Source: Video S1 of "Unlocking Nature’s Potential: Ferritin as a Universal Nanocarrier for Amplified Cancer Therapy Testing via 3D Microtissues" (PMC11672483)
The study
The authors load the drugs valproic acid and doxorubicin into the protein cage ferritin and test these carriers on human cancer cells grown as flat monolayers and as 3D spheroids. Three lines are used: MCF-7 (breast), C4-2 (prostate) and HT-29 (colon).

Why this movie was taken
It belongs to the set-up work before drug testing, in which spheroids of each line are followed for 7 days in custom microwells in a 96-well plate. From the file order this should be C4-2, but no label in the frames shown confirms the line. Bright-field microscopy, apparently no drug and no fluorescent marker. Single panel; the day is printed in red, from Day 1 to Day 7. The file has 155 frames but only about 5 distinct images, so it is a slide sequence of stills. Seeding number for this movie is not stated (30 to 1000 cells per microwell were tested). Scale not given; the dotted lines are not explained.

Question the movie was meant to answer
What happens, if anything, to the size, outline and packing of the spheroid over the days of culture?

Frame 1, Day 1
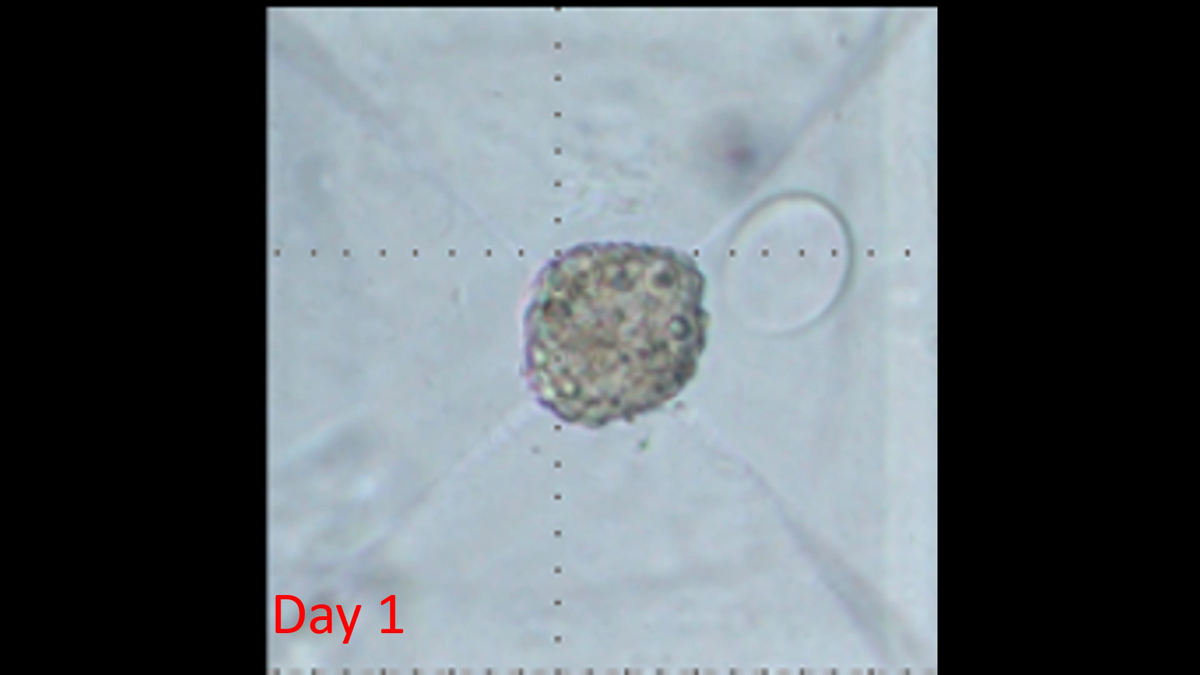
The tumour cells, very probably C4-2 prostate cancer cells because the companion movies show HT-29 and MCF-7, have already gathered into one coherent cluster by Day 1. None is seen spreading on the microwell as cells do on culture plastic. The well's sloping walls, whose edges converge on the cluster, probably funnel settling cells together so that they adhere mainly to each other. In mammary epithelial and breast cancer lines, E-cadherin, actin and microtubules drive both the gathering and the later compaction, while integrin signalling through FAK matters to a degree that depends on the line (PMC6361217). C4-2 derives from LNCaP and makes E-cadherin that can be lowered experimentally (PMC5432240), so a similar route is plausible here, though bright-field cannot show these molecules.

Assembly is well advanced but compaction looks incomplete. Individual rounded cells still bulge from a scalloped edge, and the interior remains granular and lets about three quarters of the light through, so the cells have probably not yet merged into a smooth, dense tissue. The slightly squared outline may reflect the shape of the well's base. A few darker, round bodies could be rounded or dying cells, but no viability marker distinguishes them. Almost no cells lie outside the cluster, so most cells that remained in the well have joined it.

The coming days test the balance between proliferation, which enlarges the spheroid, and tightening or cell loss, which shrinks it. Size and packing matter because they limit how oxygen, nutrients and, later, ferritin carriers penetrate.

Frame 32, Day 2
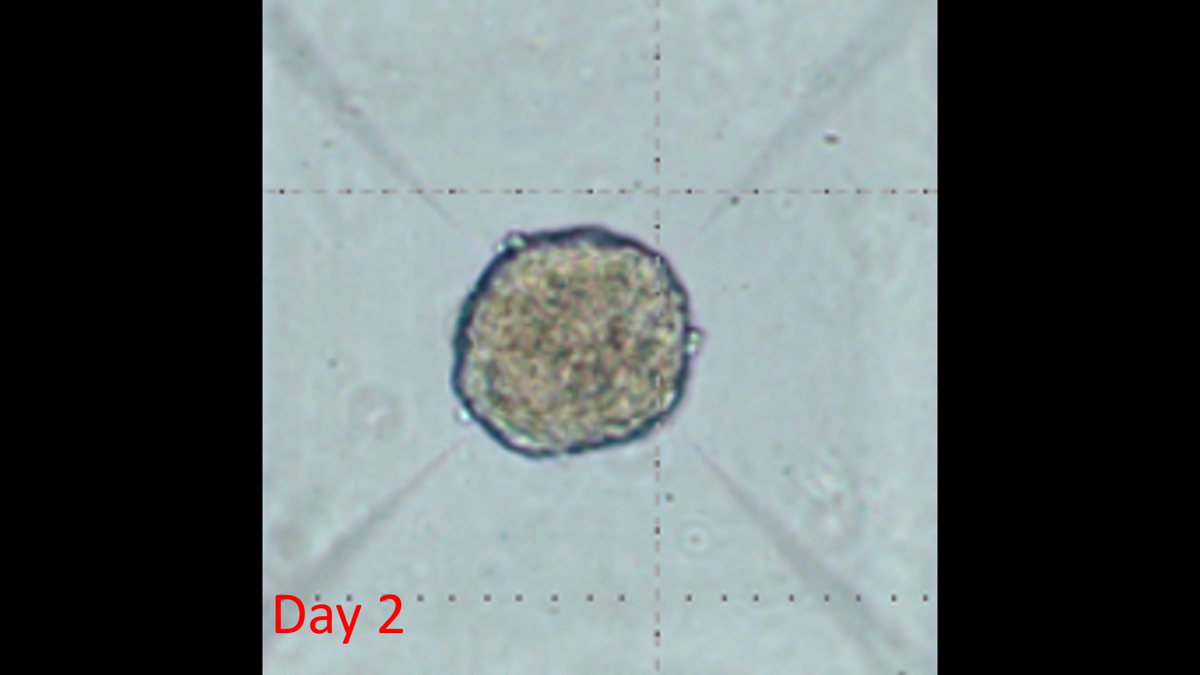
The cluster is becoming a true spheroid: its cells have tightened against one another while the whole body has enlarged. The scalloped border of bulging cells has given way to a nearly continuous contour, with only about a third of its former irregularity, and individual cells are hard to pick out inside. In other epithelial spheroids, cadherin adhesion and the actin cytoskeleton pull cells together in this phase (PMC6361217); that is probably happening here. The dark rim fits a steeper, rounder edge bending light, though focus can exaggerate it.

The spheroid is about 30% wider, or about a third if the dotted lines mark a true scale, so compaction has not produced net shrinkage. Its centre is also more opaque, by about the same proportion as the widening, which fits a body that thickened as it spread. Proliferation probably contributes, but a sphere this much wider would hold 2.2 to 2.4 times the volume, fast for one day of C4-2 growth. Late-joining cells, a change in shape or a different microwell could explain part of it; no landmark shows that this is the Day 1 well. The few small bodies on the outside may be loosely attached or shed cells; their viability is unknown.

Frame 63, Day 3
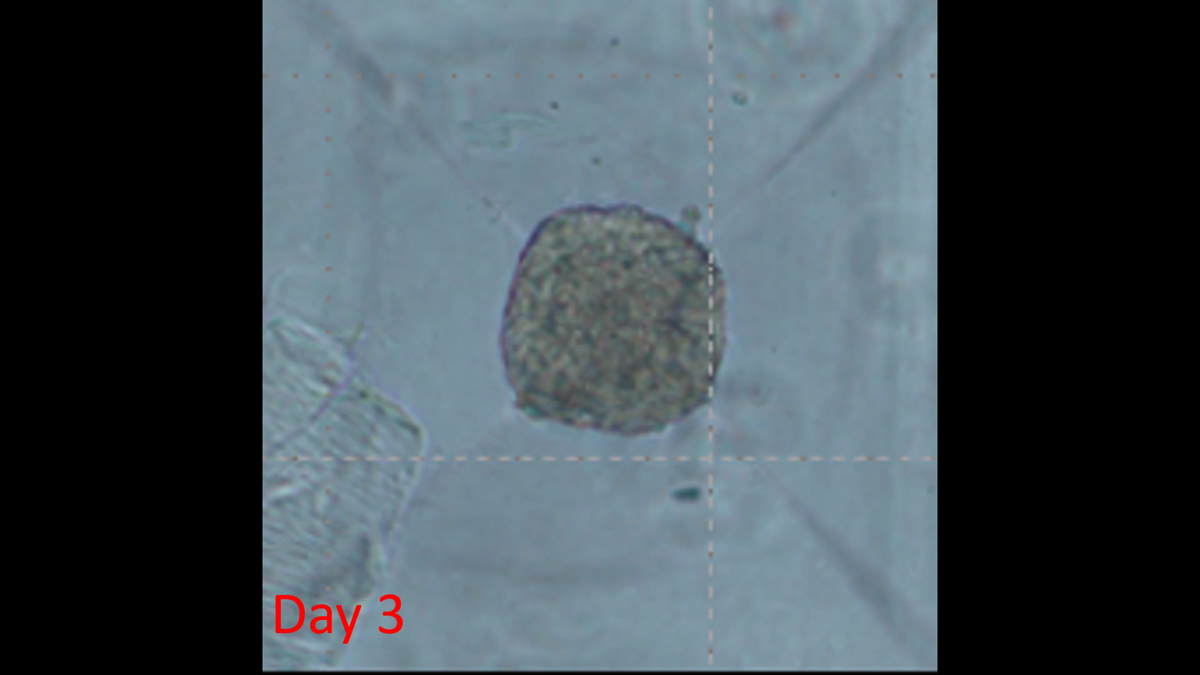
The spheroid holds together but gains little size between Day 2 and Day 3: at constant magnification its height is unchanged and its width about 5% less, while on the dotted lines, if they mark a true scale, its mean diameter is only about 4% greater. After the previous day's jump, this near-pause suggests that early enlargement was not simply steady proliferation. Division may now be offset by tighter packing or cell loss, or growth may be adding depth, which this view cannot measure. A different microwell could also contribute, since no landmark links the two days.

The interior looks finer-grained, consistent with closer packing, though focus also changes texture. It is not measurably denser: once the dimmer lighting is allowed for, the centre transmits almost the same fraction of light as on Day 2, which argues against a large gain in depth or packing. The outline is squarer, with a small protruding corner facing one of the well's converging edges, so the tapering base is probably moulding the tissue against its own rounding tension.

The thick rim has thinned without a matching change in size, so on Day 2 it was probably largely focus. One or two rounded bodies beside the surface may be shed or loosely attached cells.

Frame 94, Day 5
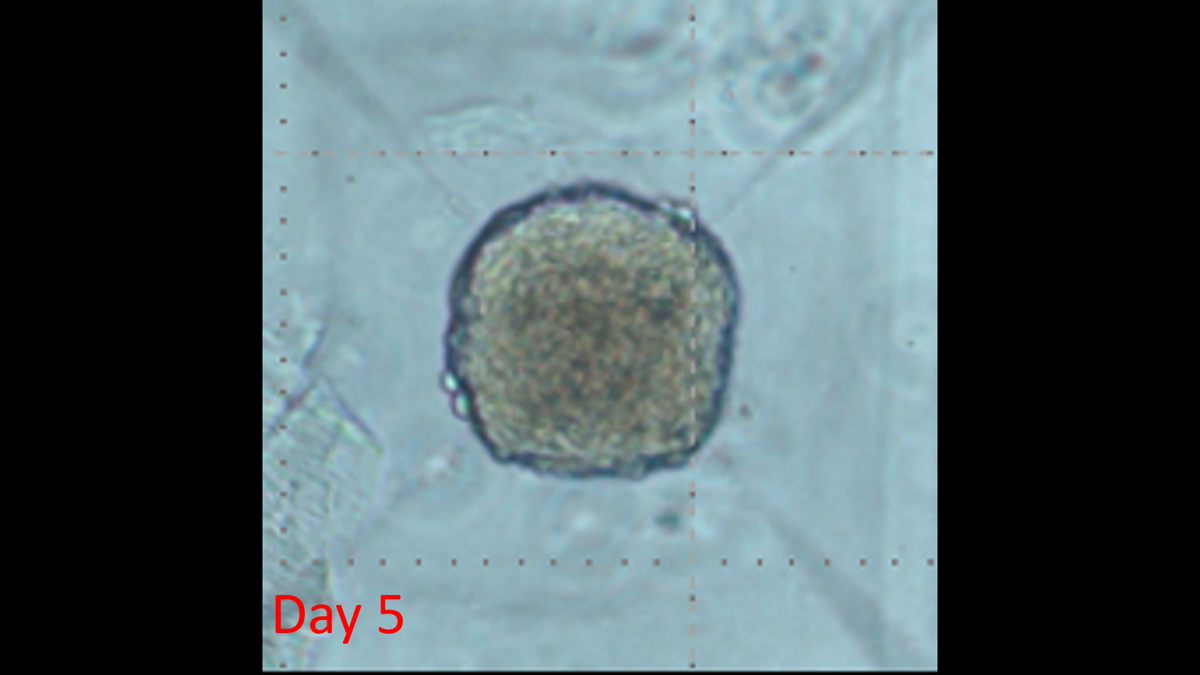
The spheroid has resumed net growth and stayed in one piece: its mean diameter is about 20% greater than on Day 3. It looks about 30% larger in the frame, but the same flake and debris lie in the well on both days and are themselves magnified by about 7%, as are the dotted lines. The shared landmarks make this the same microwell, so the growth is real. If depth kept pace, the volume rose about 1.75-fold in two days, a doubling in roughly two and a half days, which proliferation could supply. C4-2 spheroids that started at about 400 µm in another study doubled in volume in about six days (PMC8124365), so this one is probably still in a fast phase. The Day 3 near-plateau was therefore a pause, or growth into unseen depth, not a limit.

The outline is rounder and the protruding corner has softened, though it remains squarish with one flattened side, so tissue tension probably still competes with moulding by the well. A darker centre now lies inside a paler outer zone: the centre transmits a bit under 60% of the background light and the outer zone almost 80%. A thicker body absorbs and scatters more light through its middle, perhaps with tighter packing; a hypoxic or necrotic core cannot be inferred without markers. The heavy rim has returned, again probably partly focus. A few refractile rounded bodies at the surface may be loosely attached or shed cells.

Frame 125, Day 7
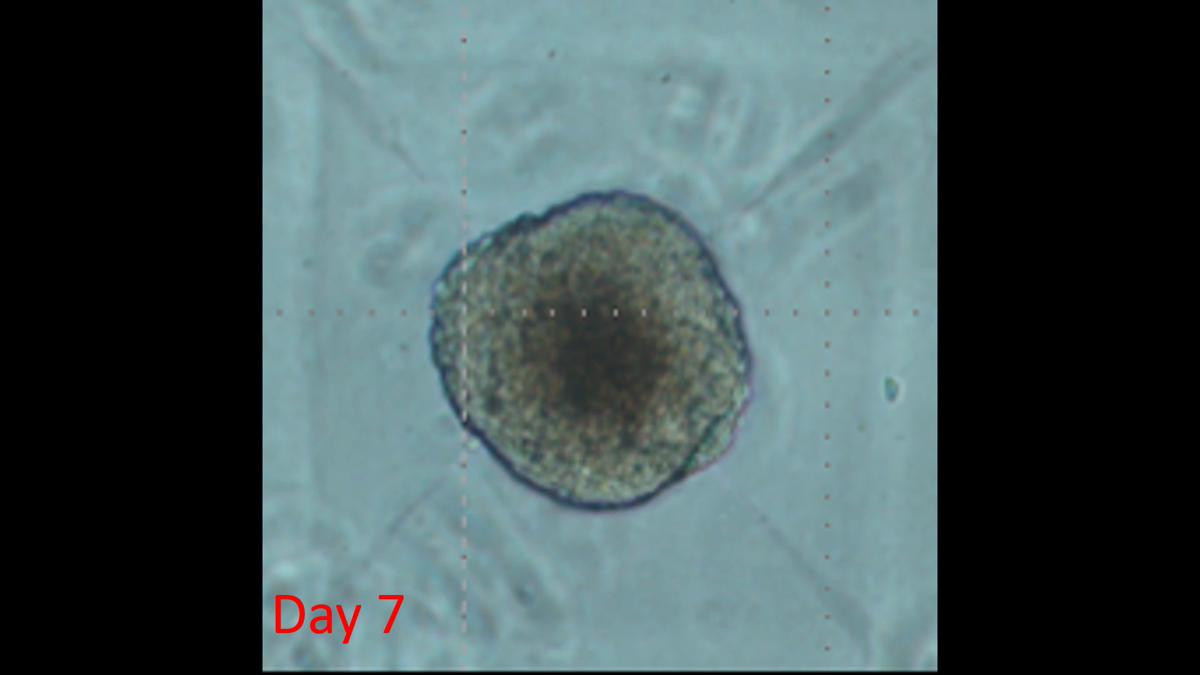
The spheroid's centre has turned opaque while its outer shell stays fairly pale. The middle now transmits only about a third of the background light, against a bit under 60% on Day 5, so its optical density has nearly doubled; the shell has darkened only slightly. Width has grown far less than this, so thickness alone explains the change only if the body deepened disproportionately. Tighter packing could add to it, and so could dying cells accumulating where oxygen and nutrients run short. In HT-29 spheroids, dark bright-field cores track necrosis staining, but the relation differs between tumour types (PMC13577338), and C4-2 spheroids of about 400 µm had no necrotic core in another study (PMC8124365). Without a scale or viability marker, these cannot be separated.

The spheroid remains one cohesive body and is probably still growing. It is 8-9% wider in both directions at constant magnification, but about 17% larger in mean diameter on the dotted lines, which followed the well's own magnification between Days 3 and 5. On that scale the pace is close to that of the previous two days, so slowing is not established. The Day 5 debris cannot be matched here, so this may be another microwell.

The flattened side is now rounded, yet the border is not uniformly smooth: one side has a shallow shoulder and another a thin pale lobe, perhaps cells growing outward or loosening. The bright attached bodies are mostly gone, either incorporated or detached.

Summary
The microwell probably gathers tumour cells, very probably C4-2, into one body by funnelling them together. Cell-cell adhesion and cortical tension then probably tighten the cluster, while division enlarges it. On Day 1 the cells form a loose, scalloped cluster with individual cells still visible. By Day 2 they have merged behind a nearly continuous border, and the body is about 30% wider. Size barely changes by Day 3, when the outline looks moulded by the tapering well. Growth resumes by Day 5: in the same microwell, and allowing for a 7% higher magnification, the spheroid is about 20% wider than on Day 3. By Day 7 it is 8-9% wider again at constant magnification, or about 17% larger on the dotted lines. Overall it widens about 1.75-fold at constant magnification, or nearly twofold on the dotted lines, a roughly five- to sevenfold volume gain if it is a sphere. A dark centre inside a paler shell appears by Day 5, and its optical density nearly doubles by Day 7, the largest late change. Only Days 3 and 5 can be tied to one microwell, so other day-to-day differences may partly reflect different spheroids.

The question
The movie answers this partly. The spheroid clearly enlarges overall, with one near-pause on Day 3; a slowdown by Day 7 is not established, because it depends on an uncertain magnification. Its outline changes from scalloped on Day 1 to more continuous on Day 2, then squarer on Day 3 and rounder on Day 5, with a shoulder and pale lobe on Day 7. Packing probably tightens between Days 1 and 3, as cell boundaries become hard to see, although opacity does not rise from Day 2 to Day 3. Later darkening mixes packing with thickness and possible cell death. Absolute size and variability remain unknown, because the scale is not given, depth is unseen and one spheroid is shown per day.

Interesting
1. From Day 5 to Day 7 the dark centre becomes much more opaque, while the spheroid widens by at most about 17% and the shell darkens little. Thickness alone should not nearly double the optical density, so a dense or dying core is possible; my confidence is low to moderate. The study's MCF-7 and HT-29 spheroids also have dark centres by Day 7, so this is not special to one line. Sections or optical slices with a hypoxia probe, cleaved caspase-3 and a dead-cell dye would test it.

2. Width rises, nearly stalls on Day 3, then rises again. Compaction or cell loss may offset division, growth may go into depth, or a different well may have been imaged; confidence is low. Daily 3D volume, DNA content and EdU labelling in the same wells would separate these.

3. On Day 7 the border carries a thin pale lobe and a shoulder. Cells may be growing outward locally or loosening, or a late-joining cluster may be fusing; confidence is low. Time-lapse with mixed fluorescently labelled cells, plus E-cadherin and Ki-67 staining, could distinguish these.

